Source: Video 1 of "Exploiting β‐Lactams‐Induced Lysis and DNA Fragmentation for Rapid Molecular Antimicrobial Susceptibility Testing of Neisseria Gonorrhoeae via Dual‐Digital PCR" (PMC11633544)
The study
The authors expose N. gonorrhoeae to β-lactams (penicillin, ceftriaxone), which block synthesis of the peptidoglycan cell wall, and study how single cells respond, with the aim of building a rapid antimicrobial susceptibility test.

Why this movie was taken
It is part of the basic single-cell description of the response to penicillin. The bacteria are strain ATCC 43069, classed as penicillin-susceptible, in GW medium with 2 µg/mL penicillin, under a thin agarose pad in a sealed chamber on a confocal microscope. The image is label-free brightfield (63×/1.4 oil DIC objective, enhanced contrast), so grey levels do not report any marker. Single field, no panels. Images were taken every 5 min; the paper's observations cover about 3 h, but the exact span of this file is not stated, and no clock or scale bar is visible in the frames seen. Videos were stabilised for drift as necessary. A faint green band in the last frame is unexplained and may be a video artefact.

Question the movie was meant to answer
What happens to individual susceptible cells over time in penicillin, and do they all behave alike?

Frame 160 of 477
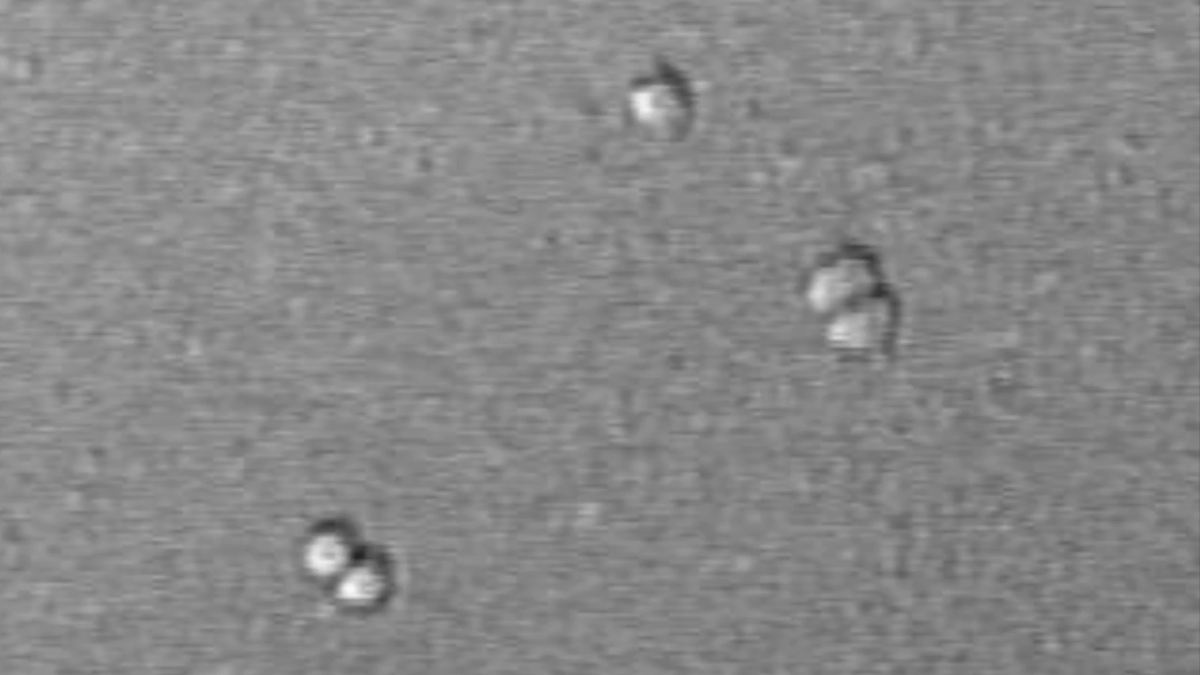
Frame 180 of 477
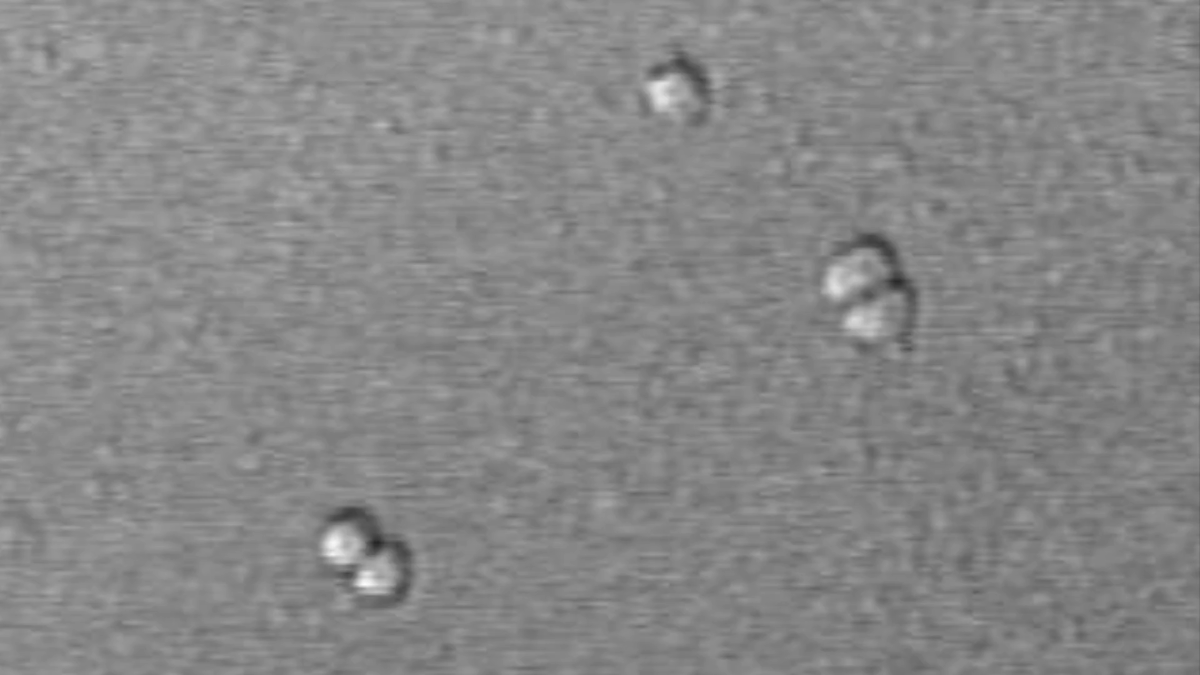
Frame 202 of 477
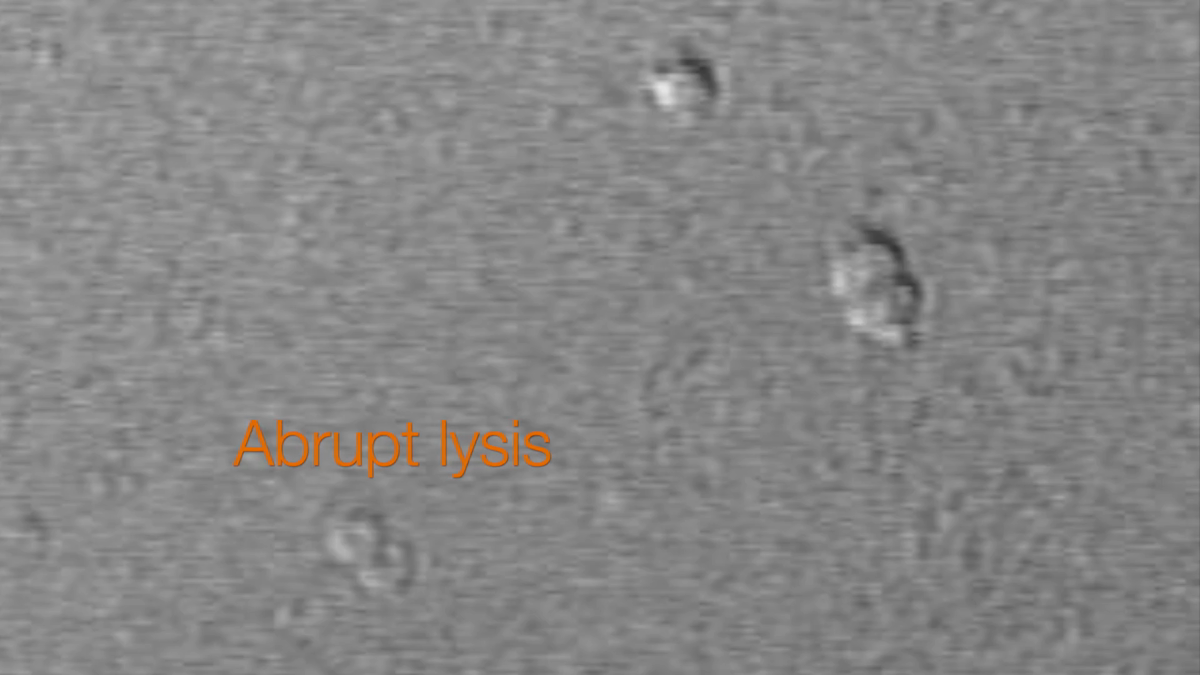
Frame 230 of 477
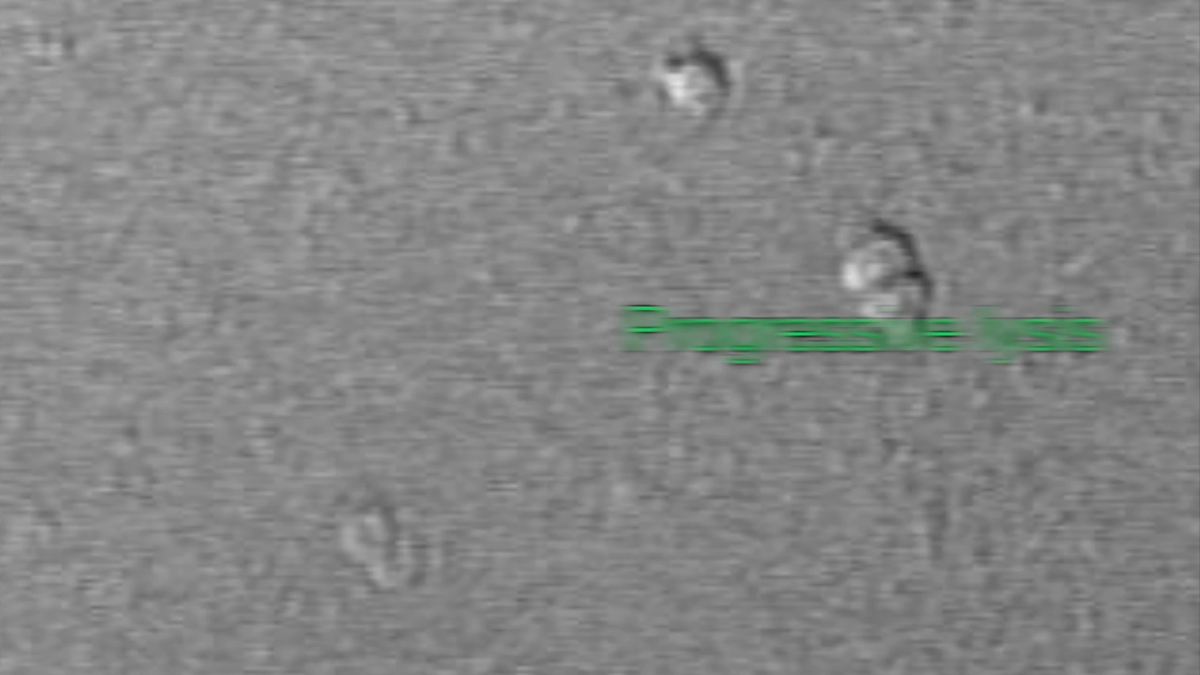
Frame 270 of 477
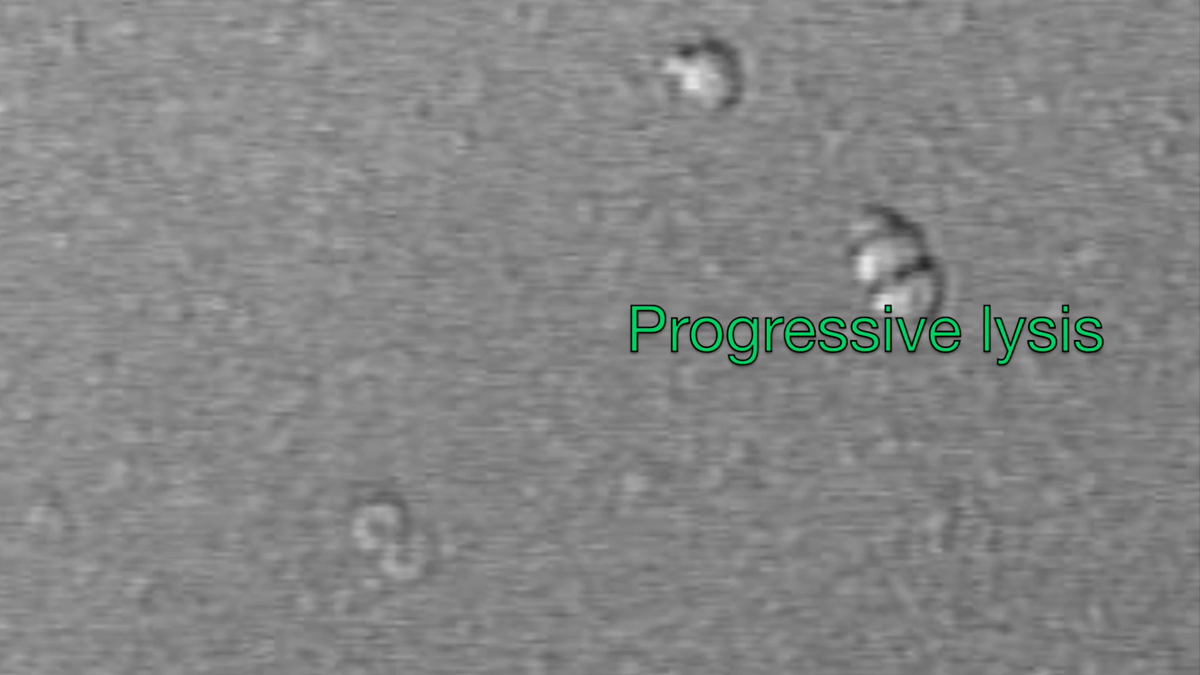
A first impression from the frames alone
Two routes to lysis in one field: no clear prelude in one pair, a lengthening polar cap in another cell, with a similarly quick final loss. Seen: the small pair is bright at frame 190 and a pale two-lobed ghost at 202, with only a softer notch at 190 as a possible warning. The larger pair's upper daughter develops a dull cap over frames 217-285, then loses most of its contrast between 285 and 298-312. Captions name the two courses abrupt and progressive. Notable and less obvious: the last step of the 'progressive' case is also short, about 1-2 acquisitions. Inference: the modes may differ mainly in whether locally weakened wall bulges before the membrane ruptures, rather than in how fast contents leave. Established: turgor breaks an envelope when wall cutting outpaces synthesis.

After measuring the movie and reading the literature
Two lysis courses, both ending in sudden loss
Of five gonococci in penicillin, two emptied together between two consecutive images without a convincing warning, two first carried a cap or bleb for several to many images and then lost most contrast within one or two, and one never lysed; the source paper already describes and plots these two courses.

No test of mechanism is possible here: there is no marker and only one image per interval. What can be said is what five cells did.

Penicillin stops gonococci from repairing their wall. Each real image is held for about ten frames, giving 48 images, more than 3 h at 5 min allows and more than in the companion movies; I therefore count acquisitions.

Two of five cells, the small pair, keep their shape for 20 acquisitions and become pale ghosts together between two images; relief falls from 33.6 to 15.2 for good. The suspected softer notch before this is mostly shared focus change. A small extra dip remains but is no larger than another image's deviation, so it is not evidence of a warning.

Two of five cells protrude first. The upper daughter of the large pair grows a polar cap, clearest over acquisitions 25-28. At matched focus its relief holds to 28 and roughly halves by 29, but the raw step is close to focus noise and a remnant shrinks over three more images. The lone top cell is cleaner: a lobe lasts about 15 acquisitions, the cell rounds up, and it is a ghost one image later. The fifth cell, the lower daughter, has a misshapen edge but is still bright at the end.

So the preludes differ and the main loss is short in all three events. 'Similarly quick' is only an upper bound. In E. coli, bulges last about 3 min before explosive lysis, which would be missed here; yet E. coli without wall insertion can also lyse suddenly. The paper's Fig 1C bears on this: I read 16 abrupt bars of about 5 min and 6 completed progressive bars of about 40-115 min, nothing between, with 14 unfinished. That favours two classes over a continuum, though the authors sorted the cells by eye. The resistant strain shows no cell becoming a ghost in any of 36 images; one untreated cell swelled into a sphere and lysed without a cap, and my contrast trace does not establish a quick last step there.

The source paper reports the finding: abrupt lysis under 5 min, and membrane protrusion followed by explosive lysis, with Fig 1D placing the last step within 5 min. Only the idea of one shared rupture is not stated in the passages read, and it is an inference that this movie cannot settle. Low interest as a new finding.

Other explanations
These subdivide or compete with the above, so they need not add to 100%.
1. One continuum: abrupt cells also bulge, only for less than one interval (about 20%, nested). For: the 3 min bulge lifetime in E. coli would be missed. Against: in Fig 1C I read 16 abrupt bars of about 5 min and 20 progressive bars; the 6 completed progressive ones last about 40-115 min, with none between 5 and 40 min (14 are cut off at 3 h). The authors assigned the classes by eye, so the gap is not decisive.
2. A separate bulge-free route in abrupt cells (about 45%, nested). For: that gap; the pair went together and kept its outline; E. coli with wall insertion stopped grows on to sudden lysis (PMC10350831). Against: a brief bulge would not be seen.
3. The cell drains gradually (about 25% for the upper daughter). For: paler cap, tail over acq 29-32, raw step near noise. Against: like-focus images put the main fall in one step; the lone cell drops well above its noise.
4. Focus or drift artefact for the losses (under 3%): relief never returns, neighbours stay bright.
5. Penicillin-independent autolysis of any one cell (about 10%): 1 untreated cell lysed in Video S3.

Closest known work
PMC11633544 (source, opened): the same cells and both courses; nothing in the observation is left as new, only the inference of a shared last step. PMC8372035 (opened, passages): E. coli, bulging, swelling, explosive lysis with a turgor model; differs in organism, rod shape, minute-scale bulges and fast imaging. PMC10350831 (opened, passages): E. coli and other Gram-negatives grow on after wall insertion stops, then lyse suddenly; does not compare two courses. PMC10333910, PMC6760813: search results only, not opened. No other single-cell gonococcal lysis movie was found in the searches made.

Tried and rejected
Warning notch at frame 190: not separable from focus noise. Small-pair swelling or lobe separation: none found, while the same area measure picks up the lone cell's growth (4,723 px at acq 16 to 6,214 at acq 31). Lower-daughter trace: discarded because of caption text; images used instead. Raw contrast step of the upper daughter: close to focus noise, so like-focus images were compared. Video S3 contrast as support for a quick last step: withdrawn, the crop is untracked and the display changes. Conversion to minutes: rejected because of the 48-image mismatch. Supplement figures: could not be displayed.

